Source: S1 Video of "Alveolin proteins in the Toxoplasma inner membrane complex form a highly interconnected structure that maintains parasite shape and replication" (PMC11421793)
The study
The authors knock out IMC6, an alveolin protein of the cytoskeletal network beneath the parasite's membrane, and compare wild-type, knockout and complemented parasites in shape, motility, invasion and replication.

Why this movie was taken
It is the wild-type reference field for the 3D motility assay. Extracellular wild-type parasites (parental strain RHΔhxgprtΔku80) were mechanically released from host cells, filtered, mixed into a Matrigel-based gel and imaged in a flow chamber. This is a single greyscale transmitted-light panel with black side borders; no fluorescent marker is visible. The methods describe brightfield stacks taken with a 60x objective, 21 slices 1 µm apart, 40 ms each; whether the movie shows one slice or a projection is not stated. Objects may lie at different depths and be out of focus. The printed clock runs from 0:00:00.000 to 0:01:39.979 over 120 frames, about 0.84 s apart. Scale bar 10 µm.

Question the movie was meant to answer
Do wild-type parasites move in a 3D gel, and if so, how many, how fast and along what kind of path?

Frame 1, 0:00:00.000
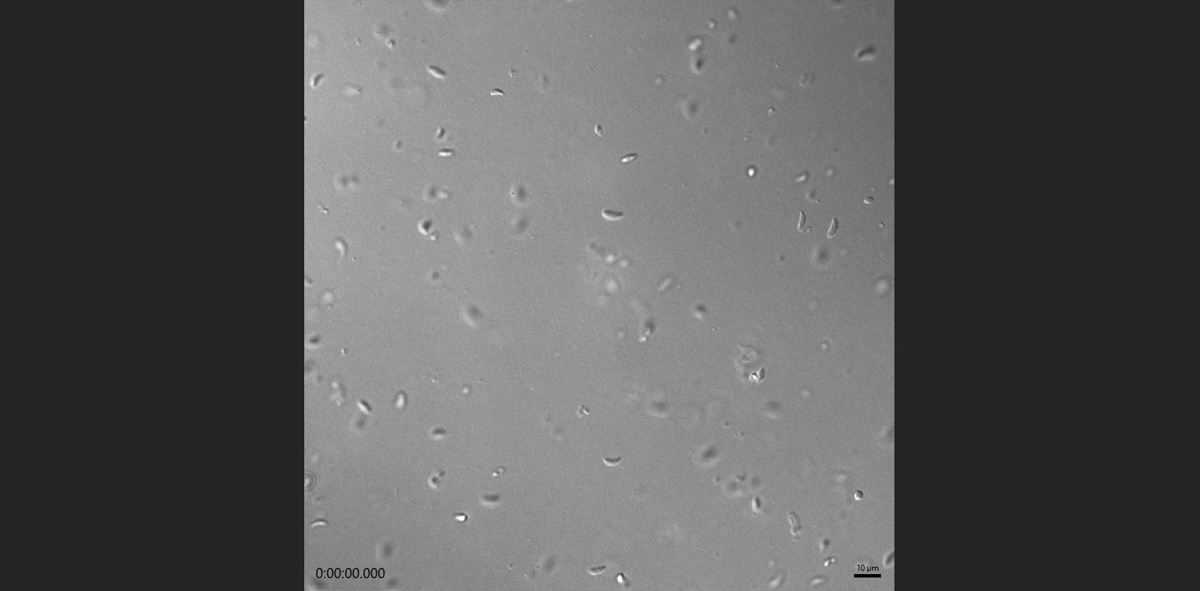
These are Toxoplasma gondii tachyzoites, the fast-dividing stage, freed from their host cells and suspended in a Matrigel-based gel. The sharpest cells are slim crescents roughly 6-8 µm long, the shape expected when the inner membrane complex is intact: flattened membrane sacs under the plasma membrane, backed by an alveolin network that includes IMC6, and by subpellicular microtubules.

From other work, that pellicle is also the motor's anchor. Myosin A, held at the inner membrane complex, drives actin filaments rearward; these are coupled to adhesins secreted from micronemes at the apical tip, so the cell pulls itself forward against the matrix. In 3D gels, wild-type tachyzoites typically follow corkscrew-like paths, probably reflecting their curved, chiral body. This field sets the wild-type baseline for asking whether losing IMC6 alters movement.

At time zero the parasites are scattered, mostly single and pointing in many directions, with no shared alignment that would suggest flow. Blurred cells lie above or below the focal plane, so the population occupies depth. Some compact, rounded bodies could be parasites seen end-on, damaged cells or host debris. One still frame cannot show who is gliding; a crescent shape shows preserved architecture, not an active motor.

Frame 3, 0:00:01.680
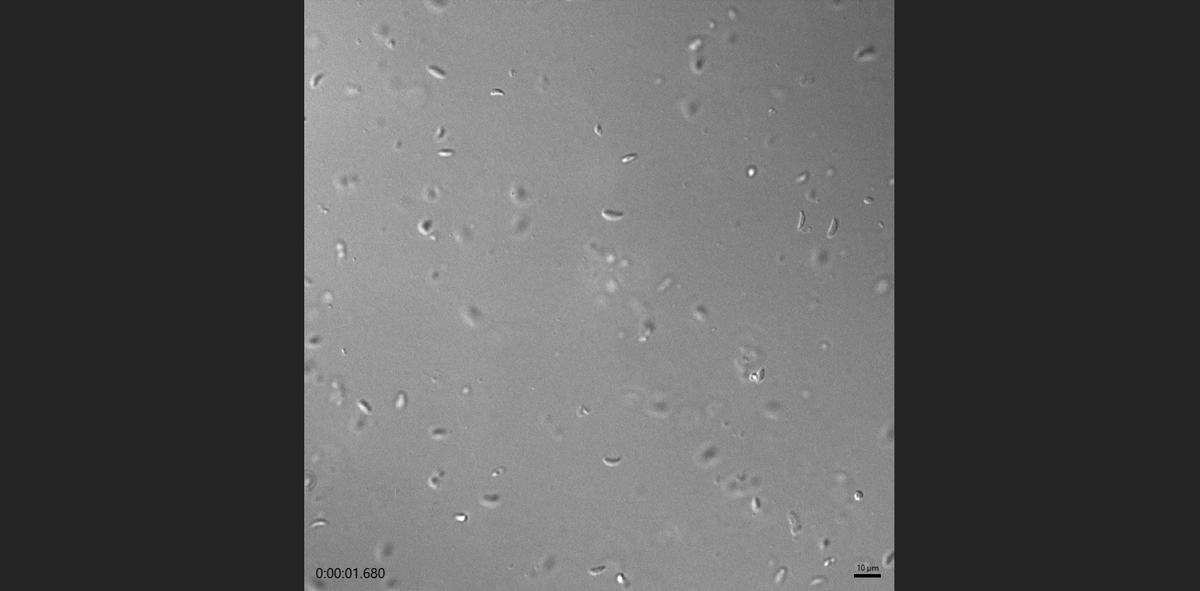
A few parasites are already gliding within these 1.7 s. At the lower right edge, a somewhat blurred parasite advances about 3 µm along its long axis (nearly 2 µm/s in plane) and comes into better focus as it goes. Left of centre, a bright body beside a blurred cell slides 2-3 µm past that neighbour while it dims, so it is probably gliding out of the focal plane. Pulling against the gel with the actin-myosin motor would give such individual, axis-aligned movement.

A third parasite, near the left edge, changes from a curved crescent to a two-lobed profile with little net displacement. It is probably rolling about its long axis or tilting in depth, as a curved cell would in a corkscrew turn.

Most sharp crescents hold both position and orientation, so neither flow nor a focus shift is moving the field. In an earlier Matrigel study, moving tachyzoites averaged about 0.6 µm/s with peaks near 2 µm/s (PMC3906025). An average glider would cover only about 1 µm here, so stillness does not yet show that a cell is non-motile.

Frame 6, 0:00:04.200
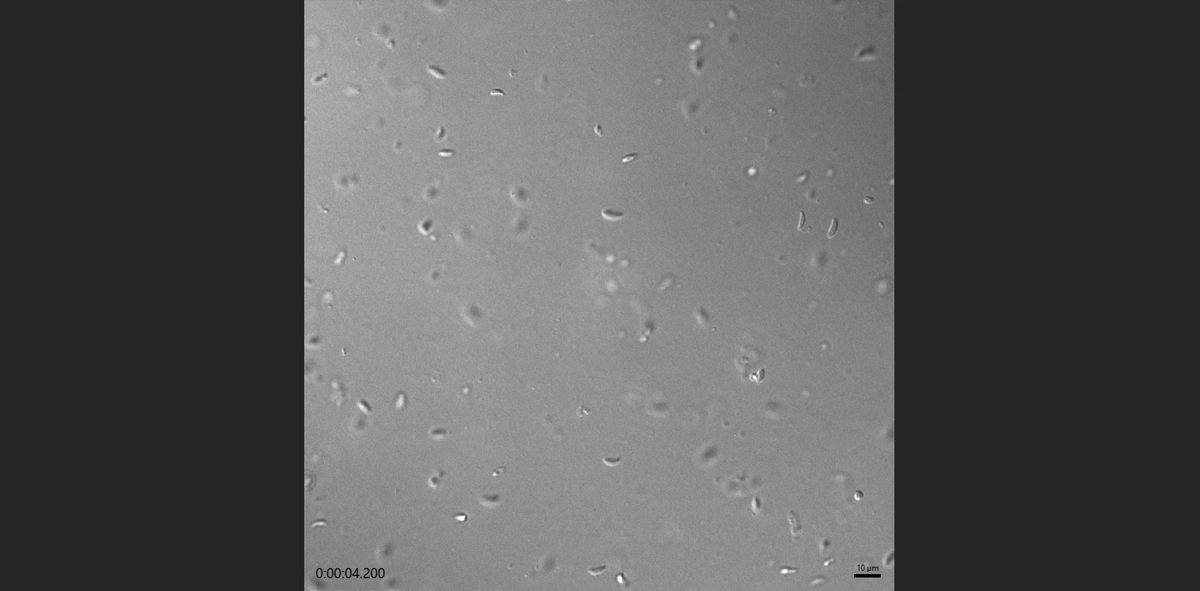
The same few parasites keep gliding, and their displacement comes combined with rotation. The left-edge parasite now shifts 2-3 µm, about 1 µm/s. As it goes, its two-lobed profile merges into a single tapered one, then reappears tilted. Rolling about its long axis while advancing would produce this sequence, as expected if the motor pushes a curved body along a helix, though a full turn has not been shown.

Near the lower right edge, the glider swings from steep to nearly horizontal while its centre moves nearly 3 µm, so its path bends as its body turns. The dimming body left of centre slides another 2-3 µm and almost disappears, as it would if it were leaving the focal plane. A crescent near the upper left pivots with less than 2 µm of travel, and a blurred cell right of centre lengthens obliquely, probably tilting in depth. The round body at upper right just begins to lose focus, so it may be moving axially.

Most neighbours stay fixed, so bulk flow cannot explain these separate movements. Whether the idle cells are quiescent, between bouts of gliding or damaged remains unknown.

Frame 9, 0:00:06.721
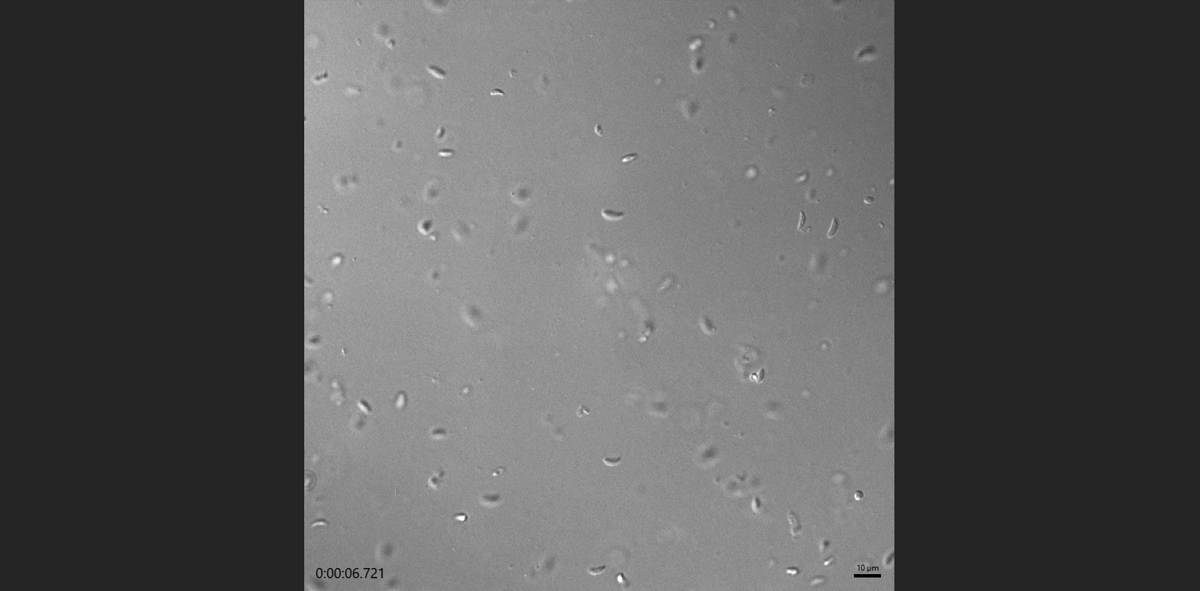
A parasite that had only been tilting now glides in a sustained, directed way. The slightly out-of-focus crescent right of centre advances roughly along its long axis, shifting about 4 µm in 2.5 s (near 1.6 µm/s) with every step in the same direction. Its neighbours stay put, so the cell is probably pulling against the gel with its actin-myosin motor. This speed is the in-plane component only, and no helical turn is visible yet.

Other active cells seem to be moving partly in depth. The elongated parasite by the left edge, at mid-height, shortens into a compact bright body, probably tilting end-on. The one at the lower right edge lies horizontal and two-lobed, advances 2-3 µm, then shortens as it nearly stops. The bright round body in the upper right loses about half its contrast while nearby cells keep their focus, so a focus change cannot explain it; it may be an end-on parasite moving axially.

Most crescents remain stationary, so motility is still confined to a minority over this short interval.

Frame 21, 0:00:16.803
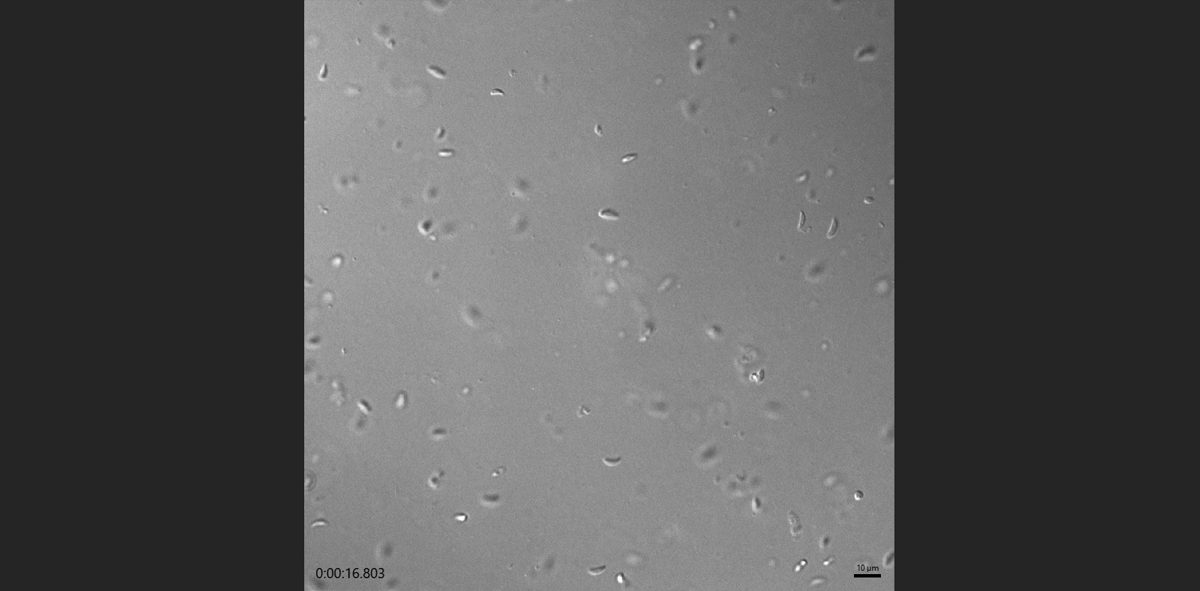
Gliding now looks episodic: individual parasites stop, start and turn at different times. The parasite right of centre that was gliding at about 1.6 µm/s advances only another 3-4 µm, mostly in the first few seconds, then stops as its profile shortens. It has probably either paused or tilted into depth, where in-plane distance underestimates travel.

Meanwhile the large central crescent, idle until now, shifts 1-2 µm and tilts late in the interval, probably as its motor engages. The upper-left parasite swings from nearly horizontal to steep, mainly in the second half; a curved body rolling through a helical turn could look like this, but no full turn is resolved. The lower right edge parasite, after a pause, tilts and advances again by 3-4 µm. Of the blurred cells, one creeps about 4 µm toward a stationary rounded body, another slips about 3 µm near the right edge, and a third emerges from blur near the bottom edge and covers about 4 µm in 5 s. The round body at upper right fades out, consistent with axial movement.

Most neighbours remain fixed, which argues against drift. Intermittent motility means short windows undercount capable cells; the trigger, perhaps calcium-driven microneme secretion, is not visible.

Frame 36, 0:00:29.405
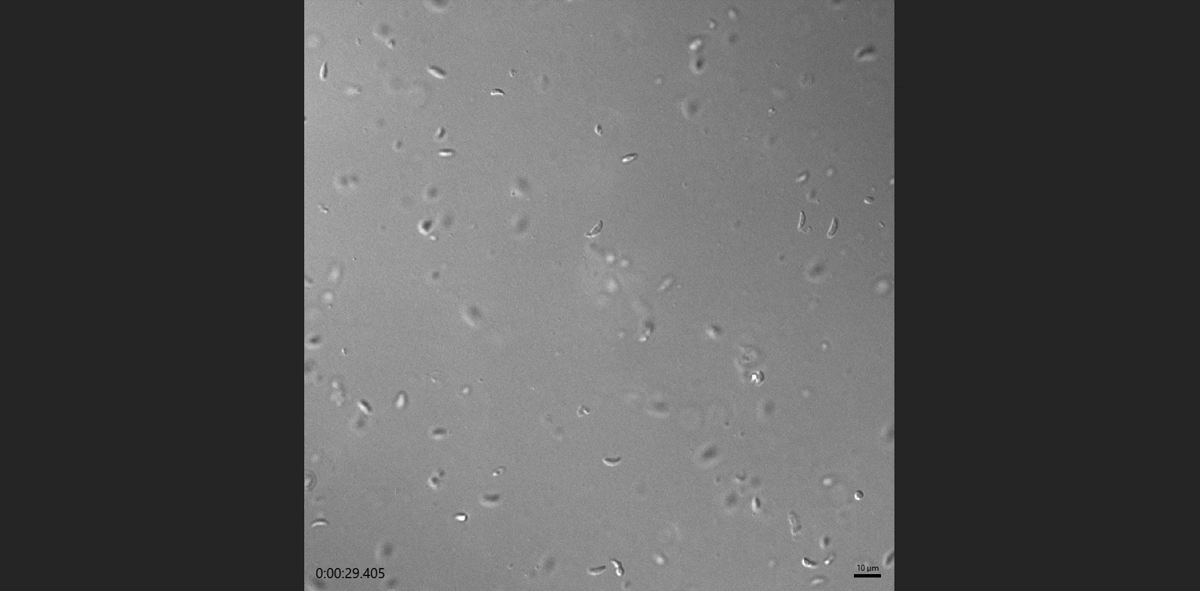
The large central parasite now glides along a curved path, supporting the earlier guess that its motor was engaging. It first shortens and barely advances for about 4 s, with one end hooking sideways. The rest of the body then swings from horizontal to steep, and the cell moves on to reappear as a slim oblique crescent. Its centre travels 7-8 µm in 12.6 s (near 0.6 µm/s, in plane). Advance coupled to turning and changing profile fits myosin-driven gliding of a curved body that rolls as it goes, probably part of a corkscrew. One arc does not prove a helix, and the hook could be a real bend or a tilt seen in projection.

Several others glide at the same time. The blurred parasite near the bottom edge goes farthest, about 10 µm along an undulating path. The compact bright body near the left edge lengthens into a blurred oval and advances about 5 µm, supporting the reading of an end-on parasite that has resumed gliding. At the bottom edge, a compact body opens into a crescent and sets off after more than 20 s of stillness, covering about 4 µm. A blurred cell toward the lower right starts too.

Most neighbours remain fixed, so the gel is not drifting.

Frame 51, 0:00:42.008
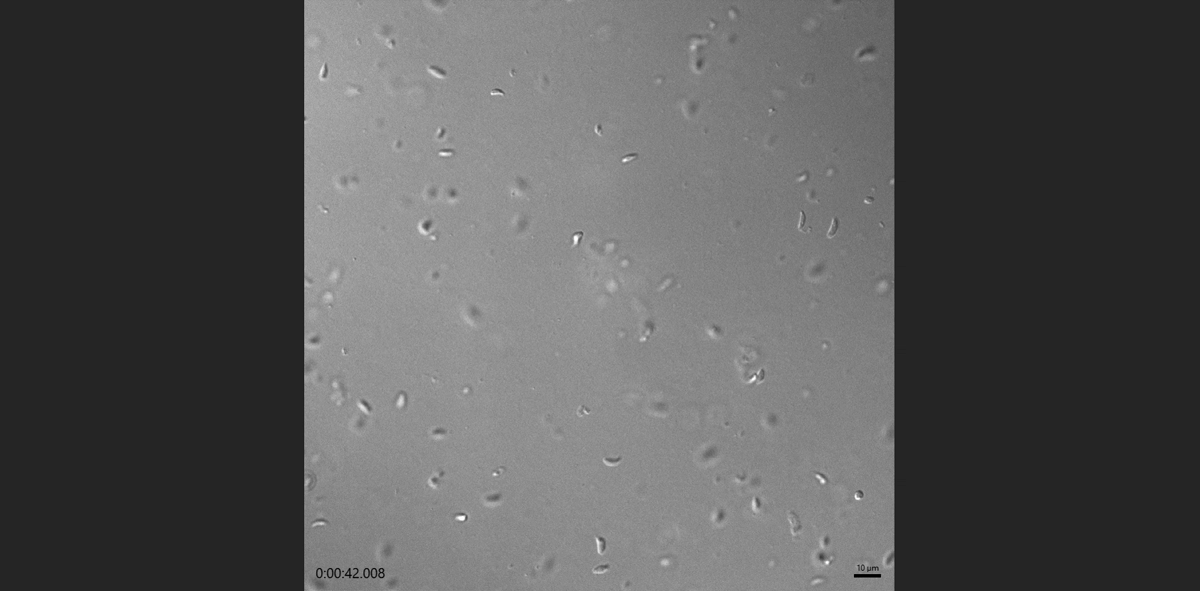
The central parasite now gives good support for corkscrew gliding, because its sequence of profiles repeats. From the slim oblique crescent it swings to horizontal, hooks at its leading end, then shortens and turns steep, much as before. The second hook comes about 17 s and 11 µm after the first, while in this interval the cell advances 7-8 µm (about 0.6 µm/s in plane). A curved body rolling while its motor drives it forward would recur this way, although its depth is not measured and handedness cannot be read.

This is also the busiest interval so far. At the bottom edge, the crescent that had just set off glides about 11 µm along a bent path, close past a neighbour that stays still. The blurred cell toward the lower right of centre covers about 8 µm, sharpens and stops. The blurred one left of centre glides about 10 µm past the stationary rounded cell and sharpens beside another blurred parasite. The lower right edge parasite glides on and blurs out of focus, and toward the lower right a compact body sharpens into a two-lobed cell with little shift; both suggest movement in depth. Below the central cell, a blurred body still until now starts to move, by about 4 µm.

Most other cells remain fixed.

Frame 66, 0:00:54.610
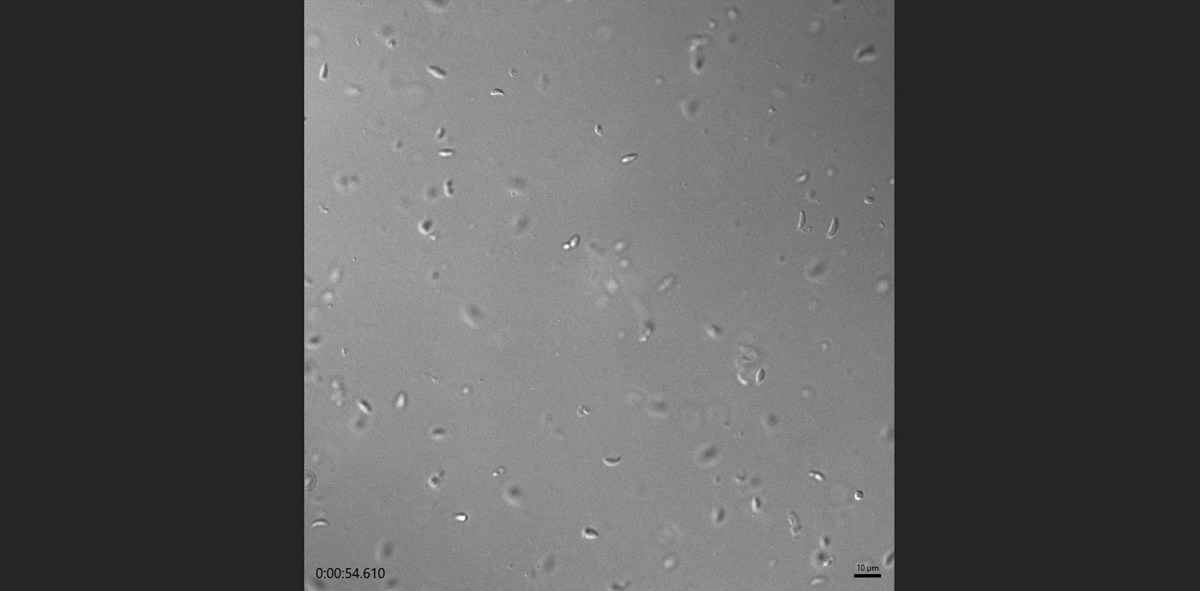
Several parasites are gliding again, while the central cell slows. It shifts only about 2 µm, reaching an oblique, two-lobed profile late in the interval, so it has paused or tipped into depth; the profile cycle does not complete a third time.

The best track is now a crescent in the lower left-centre that had lain still and sharp for about 40 s. It advances 8-9 µm (near 0.7 µm/s in plane), blurring as it goes. It tilts one way and then the other while its path rises to a crest and turns down, as a rolling, curved body on a corkscrew path could do.

The bottom pair separate in opposite directions, which flow cannot explain. The earlier glider travels another 5-6 µm in the first 8 s, then shortens and stalls; its neighbour, still until now, turns, blurs and travels nearly 10 µm to the field edge. Beside the granular debris right of centre, a crescent slides out from against a second parasite and advances about 4 µm, swinging as it moves. The parasite that had glided past the rounded cell at left sharpens into a steep crescent with little lateral shift, probably tilting in depth.

Most neighbours hold position and focus, so plane-limited tracking underestimates true path length only for the movers.

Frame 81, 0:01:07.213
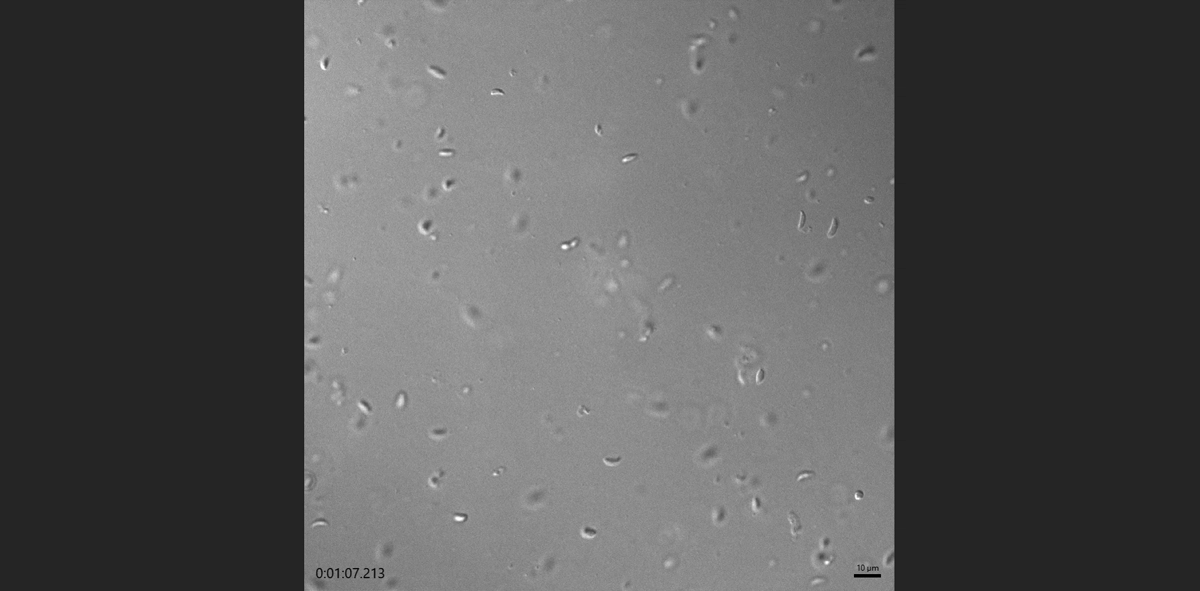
Gliding continues to pass between individuals, with one sustained run, several short bouts and one long pause. The blurred parasite in the lower left-centre glides another 8 µm, at about 1 µm/s early and roughly half that later. Its body swings from one oblique tilt through horizontal to the opposite tilt, extending the rocking seen before, and its path dips and turns up again in step. A curved cell rolling as its motor pulls it along a corkscrew would do this, though its poor focus hides which side faces up.

Toward the lower right, a two-lobed parasite sits almost still for about 8 s, then moves about 4 µm in the last 4 s and emerges as a smooth crescent. The abrupt onset fits motor engagement after a pause; calcium signalling and microneme secretion are possible triggers, but neither is visible. The upper-left crescent, idle for more than 30 s, makes the opposite kind of bout, sliding about 3 µm in the first 4 s and stopping. A blurred cell left of centre slides and turns by about 4 µm midway.

The central cell only pivots toward horizontal and shifts about 2 µm, so it remains largely paused. The steep crescent above the rounded cell shortens into a compact body, probably tipping end-on. Most neighbours stay fixed, again excluding drift.

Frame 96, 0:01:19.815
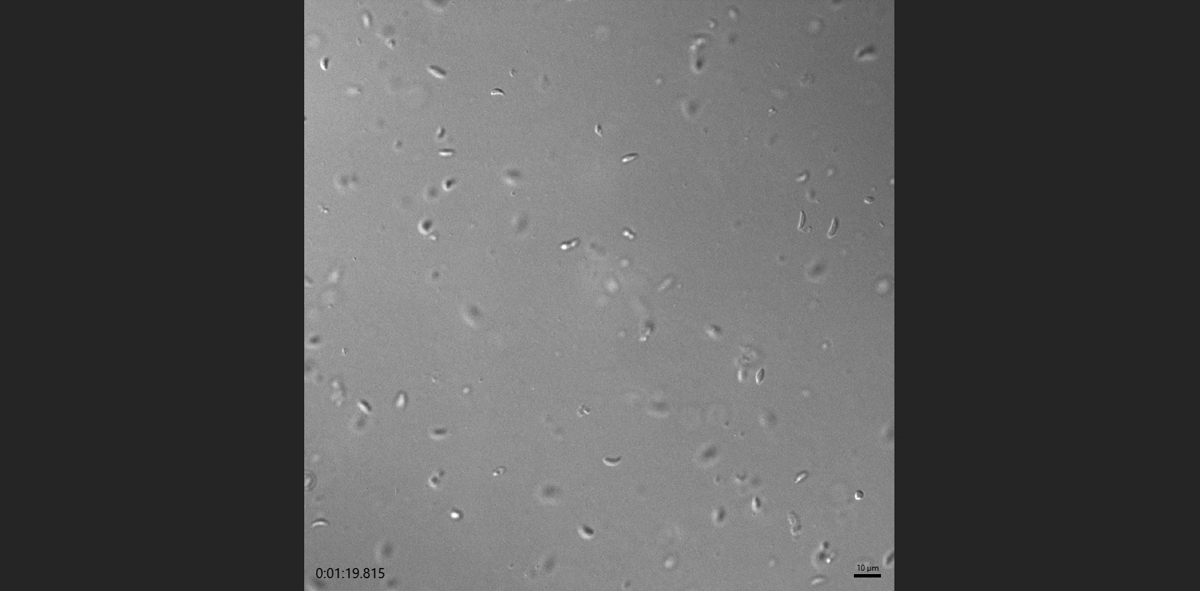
A parasite near the centre probably glides through depth, bringing the third dimension of the assay into view. It begins as a blurred, elongated body, contracts to a compact bright one within about 6 s, then reappears as a sharp, two-lobed oblique cell. Its in-plane shift is only about 3 µm, and the bright parasite beside it keeps its place and focus, so a focus change cannot explain this. A curved cell tipping as it travels between planes would fit, though its axial distance is unknown.

The lower left-centre runner slows, covering about 5 µm at roughly 0.4 µm/s and levelling toward horizontal. Its path now reaches a second crest, about 14 µm and 24 s after the first, with its body tilt recurring in step. That is what a corkscrew path would look like from the side, so this cell supports one as well as the central cell did.

Another parasite glides about 7 µm into view from the top edge at upper left. A blurred cell left of centre swings from steep to nearly horizontal almost in place, while a bright one near the bottom shortens, probably tipping end-on. Rotation without much advance may be rolling on the spot or unseen axial travel. Most other parasites stay fixed.

